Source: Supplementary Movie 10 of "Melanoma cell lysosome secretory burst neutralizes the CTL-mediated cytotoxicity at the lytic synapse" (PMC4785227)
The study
The authors bring human CD8+ CTL clones together with target cells in culture and film the contacts, looking at the target cell's side, in particular its late endosomes and lysosomes. Targets are melanoma cells or JY cells, an Epstein-Barr virus-transformed human B-cell line used as the conventional target.

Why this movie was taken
It is one of two movies of the conventional target, for comparison with melanoma cells. A JY cell pulsed with the viral peptide the CTL recognises meets a CTL preloaded with the dye CMFDA (green). The medium contains 8 µg/ml avidin-sulforhodamine (shown in pseudo-colour), which binds serglycin proteoglycans exposed at the cell surface when lysosomal vesicles fuse with it. Unlabelled cells appear in a grey, apparently transmitted-light image; no label marks which is the JY cell. Single panel, spinning-disk confocal microscope. The printed clock runs from 00:00 to 28:41 (apparently min:s). Scale bar 5 µm.

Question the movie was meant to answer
Does a JY cell expose lysosomal vesicles at its surface when it interacts with a CTL, and if so, when and where?

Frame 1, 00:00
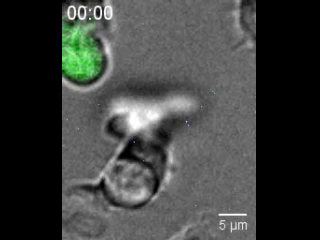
A cytotoxic T lymphocyte kills by recognising peptide on MHC class I, forming a synapse and polarising its lytic granules there. In other work, granule fusion delivers perforin, which perforates the target membrane, and granzymes, which trigger death. The target can respond: calcium entering a wounded cell makes lysosomes fuse with the plasma membrane, a known repair response that acts within seconds to a minute (PMC4814109). Avidin-sulforhodamine in the medium reports such exposure by binding serglycin proteoglycans newly displayed at the surface. Because T cells as well as B cells make serglycin (PMC3433671), the side of the contact that acquires signal, and the timing, will matter. The experiment asks whether the peptide-pulsed JY cell makes this response.

At the start the two cells have not engaged. The CMFDA-loaded CTL, partly outside the field, is rounded and separated by a few micrometres of medium from the nearest unlabelled cell. That neighbour, probably the JY target, carries a bulky round body on a thinner, flattened sheet of cytoplasm. A blurred bright structure next to it has no CMFDA signal in this confocal slice; it could be another cell lying above the plane or a raised part of the target. Neither cell carries a convincing avidin patch, only isolated noise-like specks, so there is no sign yet of lysosomal exposure, giving a clean baseline before contact.

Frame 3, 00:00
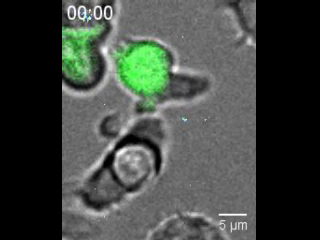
A second CTL has reached the probable JY target and is making first contact, while the CTL at the edge of the field stays apart. Its rounded body is strongly CMFDA-positive, and a short, weakly labelled protrusion meets the near end of the target. This probably lets T-cell receptors sample peptide–MHC over a small area before any broad synapse forms. A dark, unlabelled lobe beside the CTL could be a thin part of it or another cell. This CTL may be the cell that lay out of focus beside the target just before.

The target has elongated, with a blunt end under the protrusion and a tail pointing away, but this could be ordinary motility. No avidin patch marks the contact or the target surface, so lysosomal exposure is not yet detectable. A small avidin-bright particle floats in the medium a few micrometres from the target, and a few specks lie over a different unlabelled cell beside the edge CTL. The clock still reads 00:00, so the time taken by the approach is unknown.

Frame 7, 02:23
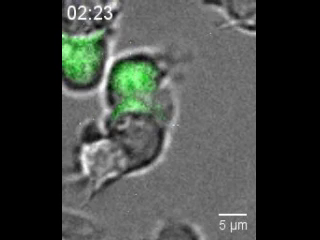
The CTL has gone from touching the target to spreading over it, probably because T-cell receptor signalling drove actin-based spreading and integrin adhesion, converting a sampling contact into a broad synapse. Its narrow protrusion, about 3 µm wide, has become a concave, CMFDA-filled cup about 10 µm across that moulds to the target's near end. Sealing this area would help confine secreted perforin and granzymes. CMFDA fills cytoplasm generally, so it cannot show whether lytic granules have polarised.

The dark lobe was probably a thin part of this CTL, since it swung in with the body as the contact broadened.

The target has rounded against the synapse, while its far end is ruffled and trails thin processes. This could be ordinary motility, and it does not establish membrane damage. Only isolated avidin specks appear, some near the contact margin but no different from those in the medium, so lysosomal exposure is still undetected about two minutes after the clock starts.

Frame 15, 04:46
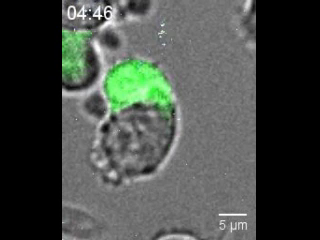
The CTL has consolidated its synapse, giving up its elongated, motile shape for a broad cap on the target. It first stretches and dims in CMFDA, then its waist disappears and its body draws down until the bright contact spans about 12 µm. T-cell receptor "stop" signalling and integrin adhesion probably drive this. A thin arm that extended along the target's flank has since partly withdrawn. The brighter CMFDA probably means more of the cell body lies in focus.

The target changes shape most. Its bulky part, still ending in thin processes, first swings out beside the flattened part under the CTL; a second unlabelled cell lying there is not excluded. The pieces then come together as one nearly spherical, granular cell. Small blebs have emerged at its far side. Rounding and blebbing suggest contraction of its actomyosin cortex, perhaps after perforin-driven calcium entry, but tail retraction could leave similar remnants, so a lethal hit is not established.

A few avidin specks recur at one flank of the contact, within about 2 µm of the CTL's thin arm, before and during rounding. They do not grow into a patch and their side of the contact is unresolved, so they could be weak exposure, CTL granule material or loose probe. Brighter specks cluster in the medium behind the CTL and are probably drifting particles. Lysosomal exposure is therefore not established.

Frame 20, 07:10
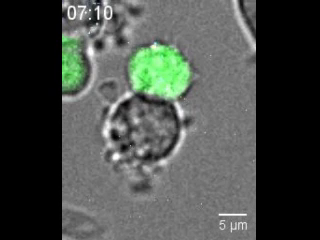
The CTL is giving up its spread synapse while remaining attached. Late in this interval its cap over the target rounds into a sphere about 11 µm across, and the concave contact flattens and narrows from about 11 to 8 µm. Weaker actin-driven spreading and renewed cortical tension probably underlie this. It could be early disengagement, since in other work CTLs release dying targets, but a rounder target offering less surface to grip would also fit.

The target stays rounded, with coarser internal granularity. Irregular blebs and remnants spread along its far side, and some now extend several micrometres beyond it. Continued blebbing strengthens the case for a stressed, contracting cortex, though focus may exaggerate the texture and death is still not shown.

The specks beside the contact's flank now lie off the membrane in the medium, which favours loose probe there. A small avidin-bright spot sits on the CTL's rear, opposite the synapse, probably one of the particles seen drifting there, now touching the CTL, rather than granule exocytosis. No distinct patch appears on the target or at the contact. The clearest avidin lies elsewhere, along the border between the edge CTL and another unlabelled cell, where it fades within the interval; that contact is cut off by the field, so exposure there is only a possibility.

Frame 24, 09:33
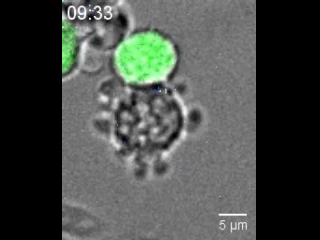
The target is now blebbing over most of its free surface. Rounded blebs 2–3 µm across stand out on both flanks, including beside the synapse, as well as at the far end, and its body has shrunk slightly while its interior has become coarser. This looks like apoptotic blebbing, in which granzyme-activated caspases would drive cortical contraction, so a lethal hit is now likely, though no death marker confirms it.

The clearest avidin signal so far at the synapse also appears: small specks at the contact persist into a cluster about 3 µm long, just on the target side of the CTL's CMFDA edge. It could report target lysosomes fusing opposite the CTL, but serglycin from CTL granules or a trapped particle would look similar. Its appearance after blebbing began argues against exposure that was early enough to protect the target.

The CTL keeps its flat, roughly 8 µm contact, so disengagement has not progressed. Its rear avidin spot shifted over the body and vanished, favouring a loose particle.

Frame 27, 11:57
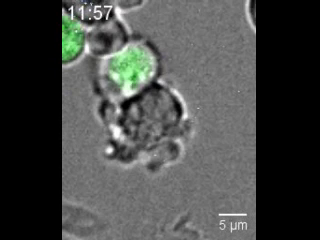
The target's blebs are growing and merging, consistent with continued actomyosin contraction in a dying cell. Its separate 2–3 µm flank and far-end blebs change shape, then give way to broad, irregular lobes around the far end. The main body has narrowed from about 12.5 to 11 µm, and its coarse granularity has softened, though focus could contribute. Apoptosis remains the likely reading, but membrane integrity and caspase activity are not reported here.

The CTL stays attached but has shifted around the target, so the contact, still about 7–8 µm, is now oblique. Its CMFDA area has shrunk and become uneven, with a weakly labelled margin on one flank. This could be renewed spreading or a different optical slice, and a neighbouring cell now presses into its rear.

The avidin cluster at the synapse vanished early in the interval and no patch replaced it. This weakens my earlier suggestion of lysosomal exposure: a drifting particle now fits better, although re-internalisation or loss of focus remains possible.

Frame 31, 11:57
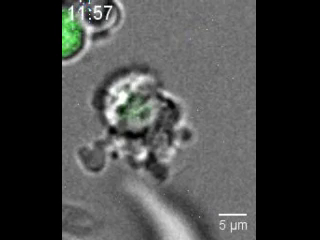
The CTL is moving up over the dying target. Its body shifts about 7 µm onto the target, first tapering at the rear and then rounding up over the near half of the target, which leaves much of that cell visible only as a crescent beside it. Actin-driven spreading and integrin traction could power this, although passive rolling of the pair is possible; either way it argues against the disengagement I suggested earlier. Its CMFDA signal shrinks to a faint central patch, probably because most of the cell has risen above the confocal slice. The edge CTL stays bright, so general bleaching is unlikely, but dye leakage from a damaged CTL is not excluded.

The target's far side bulges into lobes, one about 5 µm across on a narrow neck, consistent with apoptotic fragmentation or with blebs being pushed outward. A blurred, elongated body comes up to its far end late in the interval, probably another cell above the plane.

Avidin specks appear briefly beside a flank bleb, then vanish, so lasting lysosomal exposure remains undetected.

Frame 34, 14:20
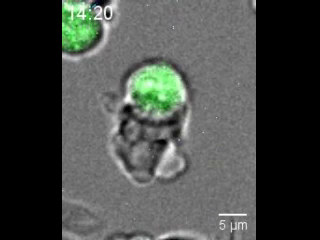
The CTL stays attached but no longer overlies the target: it settles back as a rounded cell about 11 µm across, capping the target's near end over a contact of roughly 10 µm. Its CMFDA recovers in steps to fill the body, so the earlier dimming was a focus change and the CTL did not leak its dye. The crawl onto the target was therefore temporary, and sustained integrin adhesion probably still holds the pair together.

The target has become a compact cluster of rounded, smooth lobes, first broad and then tapered, with a separate lobe about 5 µm across at its far end. This fits advanced apoptotic blebbing, though loss of membrane integrity is still unreported.

Another CMFDA-loaded CTL pointed a narrow tip to within a few micrometres of the target's far end, then withdrew without clear contact, probably while searching.

Only scattered avidin specks lie over or beside the target, so lysosomal exposure remains undetected despite extensive blebbing.

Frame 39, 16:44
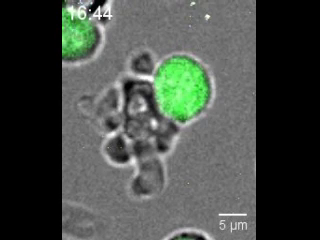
The target is now lobed so deeply that it goes from a compact cluster to a shrunken core, about 7 by 11 µm, ringed by rounded or elongated lobes 3–7 µm across. Lobes first stand out on both flanks and at the far end, then a far-end chain extends and shortens slightly, while others look almost detached, including one beside the CTL. This resembles late apoptotic blebbing. In other work, caspase-cleaved ROCK1 is needed for such forceful contraction and blebbing (PMC8087448). Necks out of the slice could still join the lobes, so separation into apoptotic bodies is not shown, and membrane integrity remains unreported.

The CTL keeps its nearly round shape while its contact shifts from the target's near end to its flank, about 9 µm long. It may be rolling or crawling, or the reshaping target may be displacing it. Either way, it has not released the target.

Larger avidin-bright particles appear late in the medium, well away from the pair, and only isolated specks overlie a lobe. No lasting patch forms at the contact or on the target, so even this extensive lobing brings no detectable lysosomal exposure.

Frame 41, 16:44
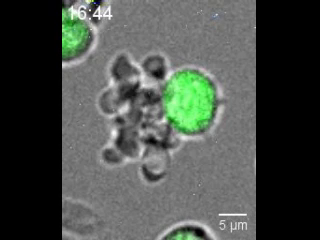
The target has lost its recognisable central body: its core is now a loose cluster of lobes, mostly 3–5 µm across, with bright gaps between them. Continued actomyosin contraction and local loss of cortical support probably push cytoplasm into the lobes. This is compatible with apoptotic fragmentation, but the lobes stay grouped and may all still be connected. The far-end chain has drawn in by about 3 µm and ends in a rounded, pale lobe with a dark crescent. That could be a fluid-filled bleb with its contents pushed aside, perhaps an early hint of swelling, but focus could produce the same look.

The CTL stays smooth, round and CMFDA-filled, so killing has not visibly harmed it. It has moved about 3 µm along the target, with a contact of roughly 8 µm, not clearly different from before.

No avidin patch marks the contact or any lobe, so lobing continues without detectable lysosomal exposure.

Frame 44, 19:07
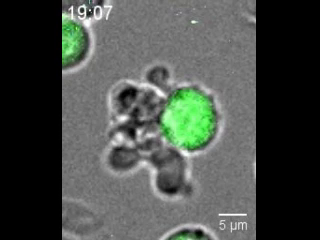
The target is still remodelling as a connected cell: its lobes merge and reshape faster than they break away. Several 3–5 µm lobes first coalesce into a broad, smooth-edged lobe on the flank and a continuous far-end arm. That arm then gives way to a lobe about 5 µm across and another about 5 by 8 µm, joined by a narrow bridge. Cytoplasm is probably being squeezed between connected blebs by actomyosin contraction, which weakens the case that they had become separate apoptotic bodies. The flank lobe now has a pale rim around dark contents, possibly a fluid-filled bleb. The far-end lobe has lost its pale interior, which weakens the hint of swelling there.

The CTL stays round and CMFDA-filled, with a contact of roughly 9 µm, so it has not begun to detach despite the target's advanced blebbing.

A bright particle sits in the medium far from the pair, but no distinct avidin patch marks the target or contact. Lysosomal exposure remains undetected.

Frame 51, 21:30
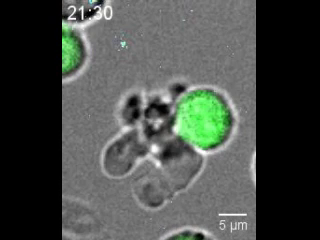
The target is now ballooning, probably because pressure drives fluid into membrane detached from the cortex. The lobe against the CTL first broadens to about 7 µm while another arm stretches from the far flank. Then, late and quickly, the lobes open into broad, thin-edged balloons 7–10 µm long, while dark material stays clumped near the contact. This could be the start of secondary necrosis, with water entering through a failing membrane. However, the balloons stay darker than the medium, about as dark as the lobes they came from, so dilution or leakage is not shown, and no viability dye reports permeability. Their faint edges may partly be a matter of focus.

The CTL stays round, about 10–11 µm across, and evenly filled with CMFDA. It shifts about 2–3 µm but remains attached.

An avidin cluster lies over a small flank lobe beside the CTL at 19:07 and is almost gone at the next recorded moment, after which similar clusters float in the medium several micrometres away. A drifting particle fits this best, though brief exposure on the lobe is possible. No lasting patch forms on the target or contact, so even ballooning brings no sustained lysosomal exposure.

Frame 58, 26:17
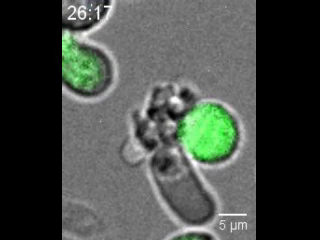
The target is sorting itself into a granular core and one giant bleb, probably because pressure drives fluid cytoplasm into membrane detached from the cortex while organelles and condensed nuclear material stay behind. Its separate balloons first merge into a broad flank lobe, which becomes a smooth sausage about 14 by 8 µm. This bleb swings around the core toward the CTL's side, probably passively. Its base encloses a dark clump behind a pale, curved boundary, perhaps displaced organelles or a nuclear fragment.

The bleb stays sharply outlined and darker than the medium, suggesting that it retains cytoplasm and weakening the case for membrane failure. A second bleb, about 4 µm across, appears late and looks pale; it could be dilute, leaking or out of focus, and only a permeability dye could tell.

The CTL remains round, CMFDA-filled and attached to the core, while the edge CTL elongates into the field. No avidin patch forms on the core, blebs or contact, so this remodelling still brings no detectable lysosomal exposure.

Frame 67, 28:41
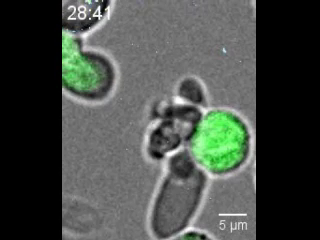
The target is still remodelling by pressure and contraction: its giant bleb, still about 15 by 8 µm and darker than the medium, swings away from the CTL without collapsing, so that membrane probably still holds cytoplasm. On the way its tip comes up against another CMFDA-loaded CTL at the edge of the field, with no visible reaction. The dark clump at its base becomes a rounded body 4–5 µm across, perhaps condensed nuclear material or packed organelles. The pale bleb lengthens and turns brighter than the medium, which points to focus or refraction more than to dilution, then disappears as the core compacts into fewer lobes; leakage there remains unproven. A darker bleb about 5 µm across persists beside the CTL.

The CTL stays round, CMFDA-filled and attached, showing no visible harm or release.

Isolated avidin specks cross the core, but no patch forms. Specks again lie along the border between the edge CTL and its unlabelled neighbour, where they have recurred since the start. Apart from small flank specks around 02:23–04:46, the transient cluster near 09:33 and the one on a flank lobe at 19:07, this target showed no avidin signal worth considering and no convincing lysosomal exposure before or during its probable death, though brief or out-of-slice events could be missed.

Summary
A CTL recognises peptide–MHC, forms a synapse and, in other work, delivers perforin and granzymes. Lysosomes fusing with the target membrane could help repair it, exposing serglycin to avidin. Here a CMFDA-loaded CTL touches the probable JY cell while the clock reads 00:00 and spreads into a broad cup by 02:23. By 04:46 the target has rounded and begun blebbing at its far side. The CTL rounds up by 07:10 but stays attached. By 09:33 blebs cover most of the target's free surface, making a lethal hit likely. The CTL moves up over the target around 11:57 and settles back by 14:20. The target becomes strongly lobed by 16:44, but its lobes later merge, so many were still connected. Its blebs balloon around 21:30 and, by 26:17, form a giant bleb beside a granular core, both persisting to 28:41. Apoptotic contraction probably drives this, though no marker reports caspases, perforation or viability. The CTL remains attached and visibly unharmed. The clock advances only in steps of 2:23, so times are approximate.

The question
The movie answers partly: it shows no convincing lysosomal exposure by this JY cell. No lasting avidin patch marks the contact or target during early blebbing (04:46–07:10), lobing (16:44–19:07) or giant bleb formation (26:17–28:41). Three weak candidates remain. A few specks recur at one flank of the contact around 02:23–04:46, as the target rounds, without growing. A roughly 3 µm cluster lies on the target side of the synapse near 09:33 and is gone before the clock next advances; it followed the first blebs. Another cluster overlies a flank bleb at 19:07 and has almost gone at the next recorded moment. Each could be target lysosomes, CTL granule serglycin or drifting probe. In the study's companion melanoma movie, the same kind of avidin probe gathers in bright patches at the CTL contact and around the target within minutes, so exposure of that size would probably be visible here, although display settings may differ. The companion JY movie likewise shows no avidin on the target through rounding and blebbing, while another, unlabelled cell in its field does light up. Brief, weak or out-of-slice exposure could still be missed, and two cells cannot represent all JY cells.

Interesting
First, the CTL holds the dying target for about 20 minutes after extensive blebbing. Release may require a death signal that is delayed here, since CTLs lacking perforin detach late in other work (PMC9299089), or adhesion may outlast killing. Attachment is clear, its cause is not. Caspase inhibition, with caspase and CTL calcium reporters, would test this.

Second, the target sorts itself into a granular core and a smooth giant bleb, about 15 by 8 µm, that stays darker than the medium. Pressure may drive cytosol into membrane detached from the cortex while the bleb stays sealed. The shape is certain, the sealing moderately likely. A permeability dye, membrane and actin markers and a ROCK inhibitor would test it.

Third, avidin specks recur from 00:00 to 28:41 over the unlabelled cell beside the edge CTL, and at 07:10 and 28:41 some lie along the border between the two. They could be lysosomal exposure or endocytosed probe in a second target, CTL granule serglycin, or stuck particles. Confidence is low, since the cell is cut off and partly behind the clock. Z-stacks with a LAMP1 antibody and unconjugated-avidin competition would test it.

